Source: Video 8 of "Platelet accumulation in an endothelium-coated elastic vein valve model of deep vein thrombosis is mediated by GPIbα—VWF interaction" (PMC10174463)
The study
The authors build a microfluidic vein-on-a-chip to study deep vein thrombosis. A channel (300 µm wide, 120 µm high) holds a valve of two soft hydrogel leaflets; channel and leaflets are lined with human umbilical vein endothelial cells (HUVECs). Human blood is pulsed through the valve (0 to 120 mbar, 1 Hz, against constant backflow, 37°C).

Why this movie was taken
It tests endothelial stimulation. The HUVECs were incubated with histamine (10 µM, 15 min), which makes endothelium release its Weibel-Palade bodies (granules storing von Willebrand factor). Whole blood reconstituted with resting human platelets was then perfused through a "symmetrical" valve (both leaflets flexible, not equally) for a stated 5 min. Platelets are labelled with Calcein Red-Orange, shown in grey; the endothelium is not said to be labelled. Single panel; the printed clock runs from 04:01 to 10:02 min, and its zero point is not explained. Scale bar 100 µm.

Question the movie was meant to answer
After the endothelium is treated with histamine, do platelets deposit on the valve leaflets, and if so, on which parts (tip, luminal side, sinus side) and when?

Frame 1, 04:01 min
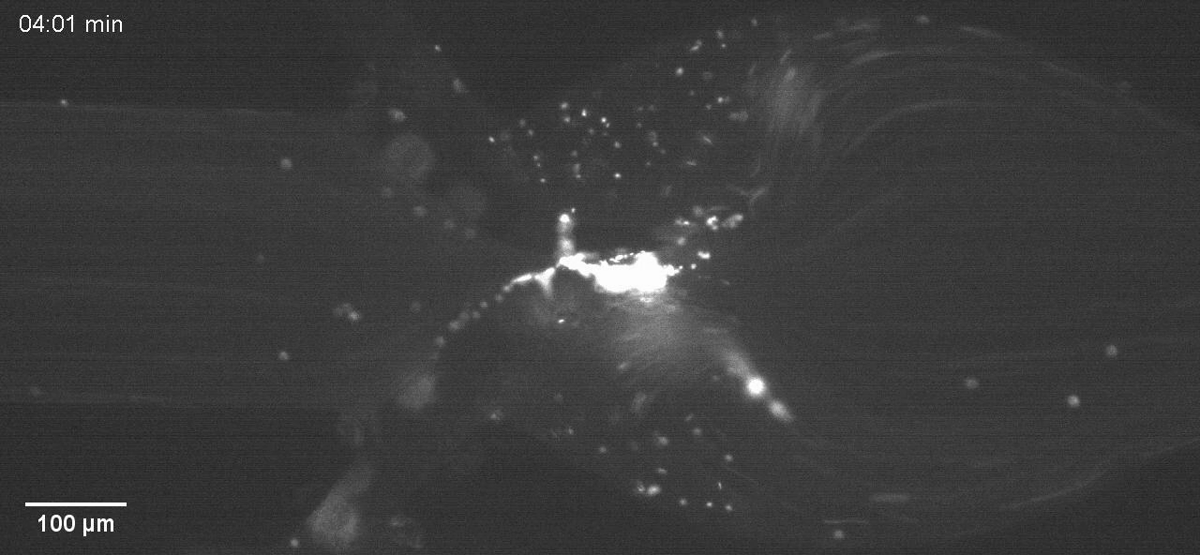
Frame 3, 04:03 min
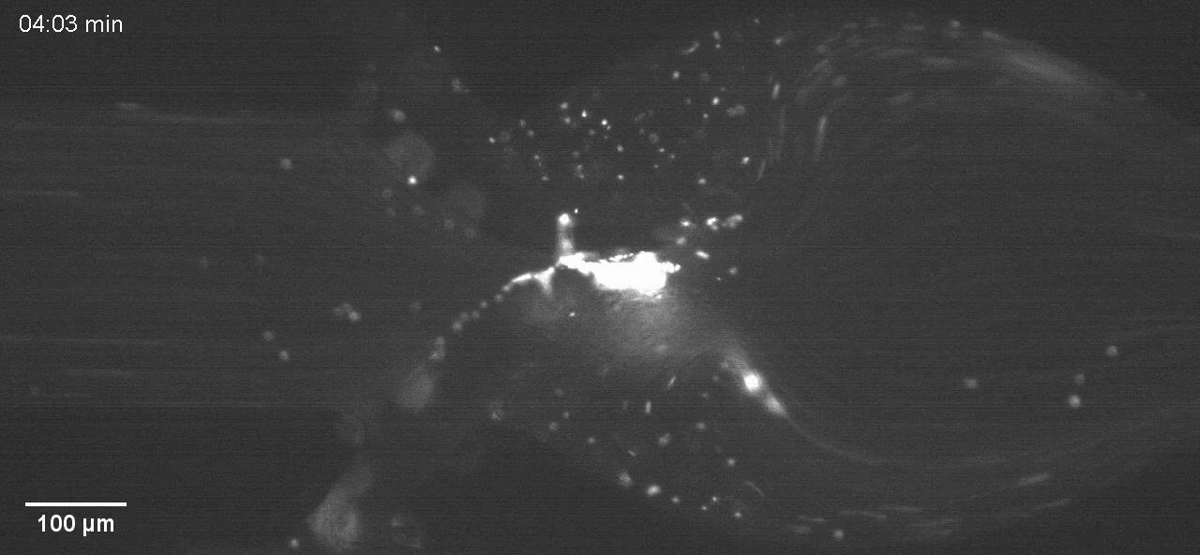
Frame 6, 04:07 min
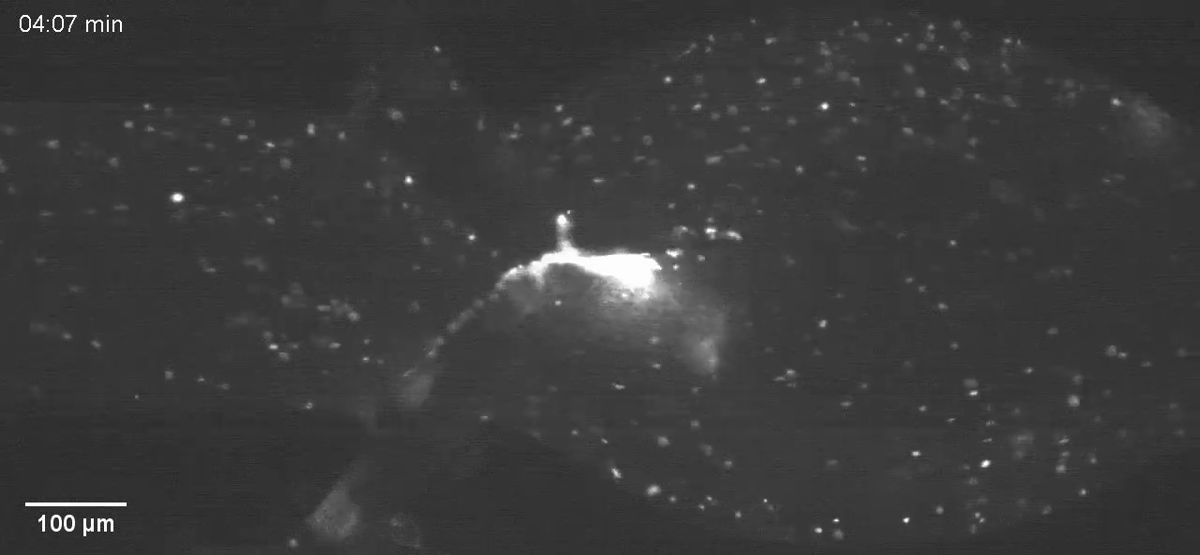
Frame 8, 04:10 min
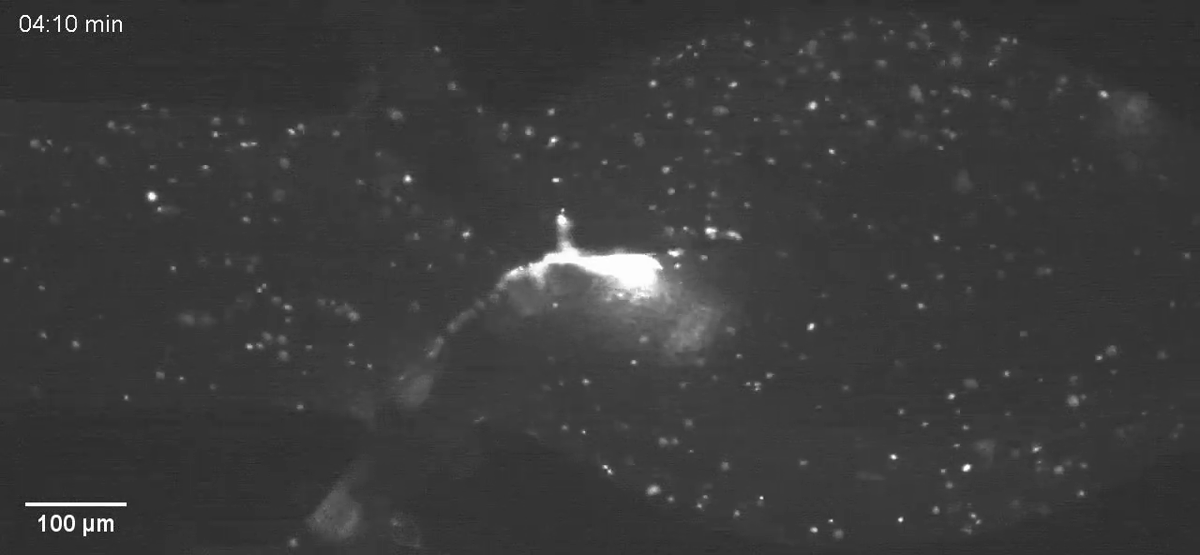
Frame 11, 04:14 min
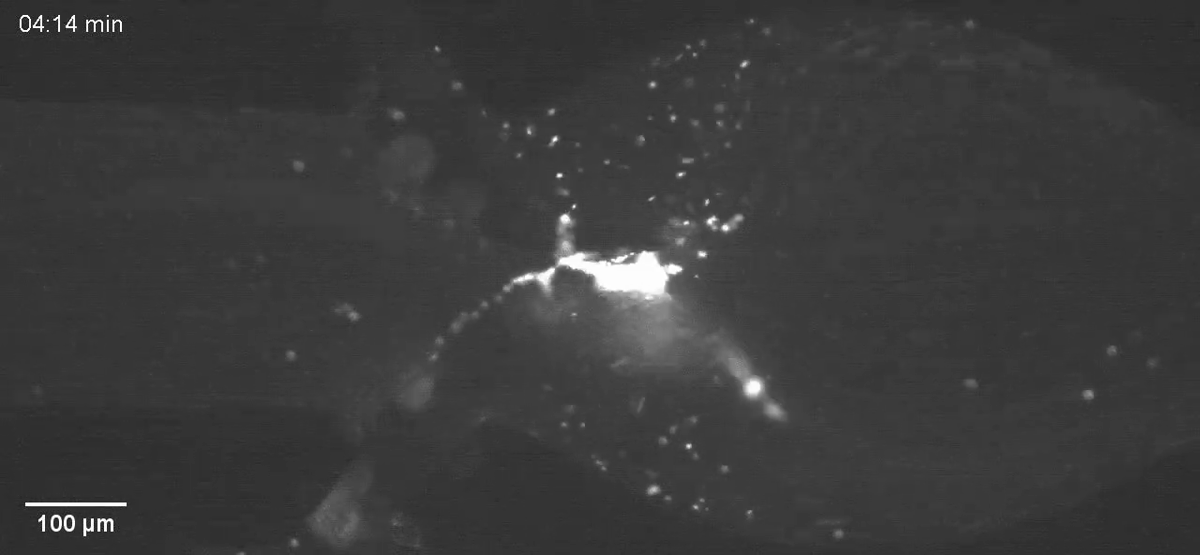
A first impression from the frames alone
Sharp structures stay fixed while the hazy mass swings: the thrombus may sit on two depth layers of one leaflet. In every pulse the bead row, spur and upright projection hardly move, yet the blurred platelet mass beside them swings tens of micrometres into the sinus and returns. The notes read this as a thrombus on a loose tether. It is also possible that the sharp platelets mark the leaflet's footprint or a wall-held edge in the focal plane, while the haze is platelets carried by a freer part of the leaflet at another height in the 120 µm channel. The gap at 08:20 and the later neck would then need no VWF or fibrin tether, and 'tip' versus 'sinus side' would partly be a depth difference.

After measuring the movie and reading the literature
Blurred clot swings farther than valve edge
In one vein-on-a-chip movie, a blurred platelet clot swings about three times as far with each pulse as the sharp platelets on the valve edge beside it; the blur suggests another depth, but no depth was imaged, and two other movies show similar swinging clots, one of them on a visible stalk.

The decisive test, a pulse-gated depth stack with labelled hydrogel, cannot be made from this movie. Depth and carrier are therefore inferences about one valve.

What is seen: in 21 of 21 measurable pulses the blurred mass moves farther than the sharp spur beside it, and in 20 of 21 more than twice as far, about 25-37 µm against 8-12 µm; the first pulse is the exception. Fixed landmarks are steady in block medians, though one matched badly in three late pulses. The sharp bead row is not still: it bends from about 1 µm near the base to 9 µm at the spur. The right-hand beads move the opposite way in 21 of 21 pulses, and the authors' outlines put them and the upright on the other leaflet. The first reader's 'one leaflet' fails for those parts.

Depth is plausible. In the early block, sharp platelets cross the mass's image and only 3 of 35 remain in the next frame, like open lumen (1 of 62) and unlike beads. But they are about half as dense as in lumen, later blocks are unusable, and a direct test for red-cell shadows did not support it.

The two-layer leaflet is not shown. A late bright bar runs from the tip into the mass and swings while adjacent tip beads move 5-11 µm, which a hinge or a twisting leaflet could both give. Other movies lean toward a compliant attachment. In thrombin movie S5 a swinging mass hangs on a visible bright neck and exceeds the lower clump twofold in 11 of 11 pulses. In thrombin movie S4 a plug exceeds its neighbouring puncta twofold in 7 of 9 and later breaks away. In eptifibatide movie S3 the same sharp-and-blurred look occurs with no excess swing, 0 of 8. So swing is not specific to histamine, and blur does not predict it.

The source paper plots histamine deposition as 2D area, in Fig 5 and Supplementary Figure S1H, with no motion or depth in what I read. The nearest work, PMC7497694, already describes weakly attached, detaching tip aggregates on a sister chip. What remains is a measured instance with a depth caveat for tip-versus-sinus areas. Whether VWF or fibrin holds the mass is untested.

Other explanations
1. Loose or stalk-like attachment (at any depth), about 60%. For: late bar continuous with the tip swings down; S5 mass on a visible neck, 11 of 11 pulses; S4 plug swings and later breaks away; sister paper says clots on stiff valve tips adhere weakly and detach. Against a purely same-depth version: sharp moving cells cross the haze. VWF or fibrin: untested.

2. Freer part of the same leaflet at another height (first reader's reading), about 22%. For: depth cues; bead displacement grows toward the tip. Against: no hydrogel edge seen moving with the haze; S3 shows the two-focus look with no excess swing, 0 of 8; S5's visible neck; leaflets are made free by a 3-5 µm uncured layer, so floor sticking is not expected, though not excluded.

3. One uniformly bending leaflet, haze nearer the tip, about 10%. For: gradient 0.6 to 9 µm. Against: late tip beads at x=610-630 move 5-11 µm while the bar rotates away.

4. Cloud of circulating platelets only, about 4%. Fine texture turns over like flow, but the envelope returns every pulse.

5. Drift, focus step or codec, about 2% for the swing. wall2 under 1 px in 18 of 21 pulses, but 2.2-10.6 px in three late ones. Brightness jumps at 16/17 and 77/78 may be cuts (inference).

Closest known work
Nearest is PMC7497694 (opened, passages): sister PEGDA valve chip, 1 Hz pulses; platelet aggregates at stiff valve tips are weakly attached, detach and re-form; leaflets kept free by a 3-5 µm uncured layer. Same: loosely held clot at a leaflet tip. What is left as new: per-pulse measurement of clot swing against leaflet-borne platelets on an endothelialised, histamine-treated valve, and the indirect depth cue. PMC10174463 (source, opened): same mass as sinus-side area, without motion or depth analysis in what I read. PMC8652131 (opened, passages): histamine-released VWF strings anchored to HUVECs recruit platelets; flat chamber, no valve; a possible tether only. PMC6915499: title and abstract opening only.

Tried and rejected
- bead1/bead2 matching after frame 160 and several in frames 1-16: neighbouring beads confused. wall2 late: 2.2-10.6 px in 3 of 21 pulses.
- Grey-75 haze contour: shifts -9 to +14 µm, merges with background. Grey-100 edge unmeasurable in 8 of 21 pulses.
- Red-cell shadow skew: against, positive in all blocks (5.1, 2.2, 0.45); dark striae are visual evidence only.
- Spots over haze after frame 77: 282 and 533, more than lumen (61, 92), probably texture between striae; not used.
- Clear-phase bar angle unstable through saturation. S4 and S5 mass centroids are of saturated pixels, so absolute swing is approximate.
- S5 scale bar misread (35 px); only ratios used. In S5 the fixed control was unstable in the first two or three pulses.
- S3 second bead (NCC 0.53-0.77) weak; comparison uses beadC (0.73-0.92).
- Two-step splice or focus change at 77/78: landmark sharpness shows no consistent step. The sister paper's particle runs used 100 ms frames, which would fit a 10-frame cycle at 1 Hz better than the printed clock (inference).

